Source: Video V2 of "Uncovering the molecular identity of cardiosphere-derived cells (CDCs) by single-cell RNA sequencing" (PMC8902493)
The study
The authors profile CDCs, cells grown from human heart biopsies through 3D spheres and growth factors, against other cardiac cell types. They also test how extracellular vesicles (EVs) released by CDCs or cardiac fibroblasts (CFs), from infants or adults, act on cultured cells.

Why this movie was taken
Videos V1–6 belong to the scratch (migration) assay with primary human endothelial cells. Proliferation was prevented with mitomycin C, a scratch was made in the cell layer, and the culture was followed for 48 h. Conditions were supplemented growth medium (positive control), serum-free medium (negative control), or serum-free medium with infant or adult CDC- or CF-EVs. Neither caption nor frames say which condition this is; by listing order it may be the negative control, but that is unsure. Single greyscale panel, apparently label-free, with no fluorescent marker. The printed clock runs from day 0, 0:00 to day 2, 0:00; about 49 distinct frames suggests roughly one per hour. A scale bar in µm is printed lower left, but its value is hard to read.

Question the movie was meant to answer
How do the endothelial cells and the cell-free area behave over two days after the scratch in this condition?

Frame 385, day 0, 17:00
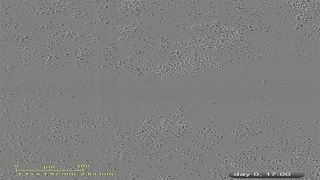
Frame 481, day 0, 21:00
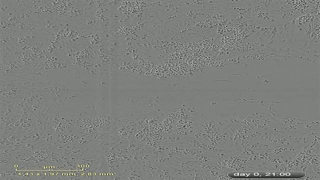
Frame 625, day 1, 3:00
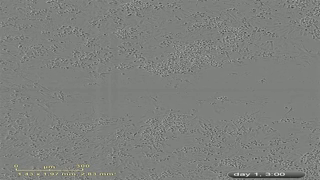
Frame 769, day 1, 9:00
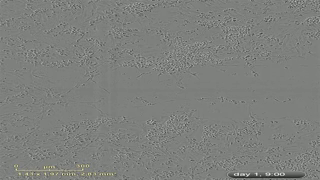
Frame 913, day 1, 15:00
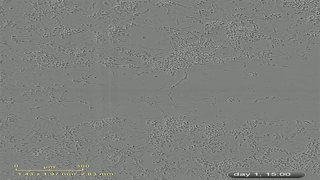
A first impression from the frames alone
The dense patch switches from a smooth creeping front to a spiky, strand-emitting one as its advance stops. Seen: until about 17 h the patch moves forward as a smooth, bulging edge with almost no processes. From 18-19 h a slender arc leaves its flank. Oblique profiles stand off the front at 22-23 h. At 30-36 h several spurs and a branched strand leave the same front at once, while the front has stopped or is drawing back. Known: endothelial cells can move as a cohesive sheet or as invasive, sprout-like leaders. Inference: the cells change mode from outward spreading under crowding to single-cell or cord-like probing, about a day after the scratch. Ageing medium, loosening junctions, or release from crowding could each trigger it. A simple failure to migrate would not predict more protrusions as the front loses ground.

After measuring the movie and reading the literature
Starved wound edge turns spiky while receding
In one serum-free well, the dense edge of a scratched blood-vessel cell layer creeps forward for about 19 hours, stalls and draws back, and thin strands become visible in a zone where faint, flat cell texture was already present.

Two tests this claim needs could not be done: following single cells from flat to strand-like, and measuring whether strand tips move. The cause is therefore untested.

The movie is the negative control: endothelial cells, blocked from dividing, scratched, and kept in serum-free medium for 48 h. The first reader saw a dense patch creep forward with a smooth edge, stop, and then send out spurs. Most of that is in the pixels, but the order differs.

In this one patch the dense edge advances about 70 um by 17-24 h and draws back about 75 um by 41-44 h, at 6 of 6 thresholds. Strong thin strands occur near it in 1 of the first 19 hours, 5 of 9 hours at 21-29 h, 16 of 16 at 30-45 h, and none of the last three. Compression alone is an unlikely reason for their early absence: a real strand pasted into early hours was recovered 6 of 6 times at full contrast. At half contrast it was 4 of 6 and at a quarter none, so weak early processes remain possible.

The early edge was not truly bare. A faint zone of texture ahead of it is clear by 15-17 h, before the first strong central strand and before the edge turns back. To about 39 h its reach hardly changes while the dense edge recedes (aspect-corrected view).

I infer that spread cells went out first, and that the patch then withdrew and left them as narrow strands; I put this at about even odds. Active probing is the main rival. One strand visibly lengthens at 38-39 h, and a contaminated tip measurement trends weakly outward. So more strands as the front loses ground is confirmed as a coincidence in time, not as a switch of cell state.

Elsewhere, 3 of 3 measured serum-free EV wells gain thin profiles late, but not with one shared onset. Front reversal is clean in 2 of 3 fronts tested, and dense area falls in V2 but not V3. The growth-medium well closes. With one well per condition, no treatment effect can be claimed.

The paper measures only cell-free area. Fig. 5G already draws a finger-like negative-control edge at 24 h, without comment in the passages read; the image of Fig. S14 was not opened. Endothelial leader cells and slowing closure are known. What is left is an hourly ordering in one patch, of modest interest. It suggests that a hand-traced cell-free area may depend on whether faint flat cells are counted.

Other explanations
1. Active change to single-cell or cord-like probing (the reader's view): about 30%. For: branched tips, hourly turnover, the 38-39 h extension and free cell at 40-42 h, and the weak positive tip trend (contaminated). Against: low-contrast outgrowth preceded the supposed switch and kept the same reach while the edge receded. The deciding test, tracking tips and strand bases at higher resolution, cannot be run here.
2. Visibility only, with an unchanged rate of protrusion: about 12%. For: quarter-contrast strands are never recovered, and faint texture exists early. Against: full-contrast strands would have been found, and the front's reversal is separate.
3. Codec, focus or stage drift: about 5%. Against: sharpness is stable after about 17 h, blank control texture stays low at y=84, and the upper and lower patches do not shift together.
4. Other, about 3%. Crowding release, ageing medium and loosened junctions as triggers cannot be separated and were not tested.

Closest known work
Nearest opened: PMC8902493 (the source), whose Fig. 5G draws finger-like NegCtr edges at 24 h. Left as new: only the hourly order (faint zone, then front reversal with strands), in one patch.
PMC4776176 (opened, passages): HUVEC leader cells with discontinuous adherens junctions lead migrating clusters. Same: leaders at an endothelial edge. Differs: low-serum growth supplement, advancing fronts, 16 h, no withdrawal in the passages read.
PMC8064576 (opened, passages): endothelial scratch, fast for 5 h then slow to 24 h. Same: closure slows. Differs: no reversal or strands in the passages read.
PMC6110746 (abstract only): followers elect leaders at epithelial margins. Differs: epithelium.
PMC10008632 (abstract only): contractile smooth-muscle sheets open holes and cluster. Differs: cell type, no scratch.
About ten keyword searches of titles and abstracts found no match to this time course; that is weak evidence of absence.

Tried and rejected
First ridge-filter count: too insensitive, badly placed patch reference; replaced.
Strand-tip tracking: contaminated by unrelated cells; its weak outward trend (p = 0.056) runs against my reading and is reported, not used.
V1 whole-gap count as a negative control: invalid, since the gap fills.
V2 lower patch as a replicate: irregular after 24 h, counted as not clean.
Dense-area fraction: falls in V2 (0.217 to 0.177) but not in V3 (0.192 to 0.220), so it does not support a general withdrawal.
Drift, focus and duplicate frames: checked, not the cause.

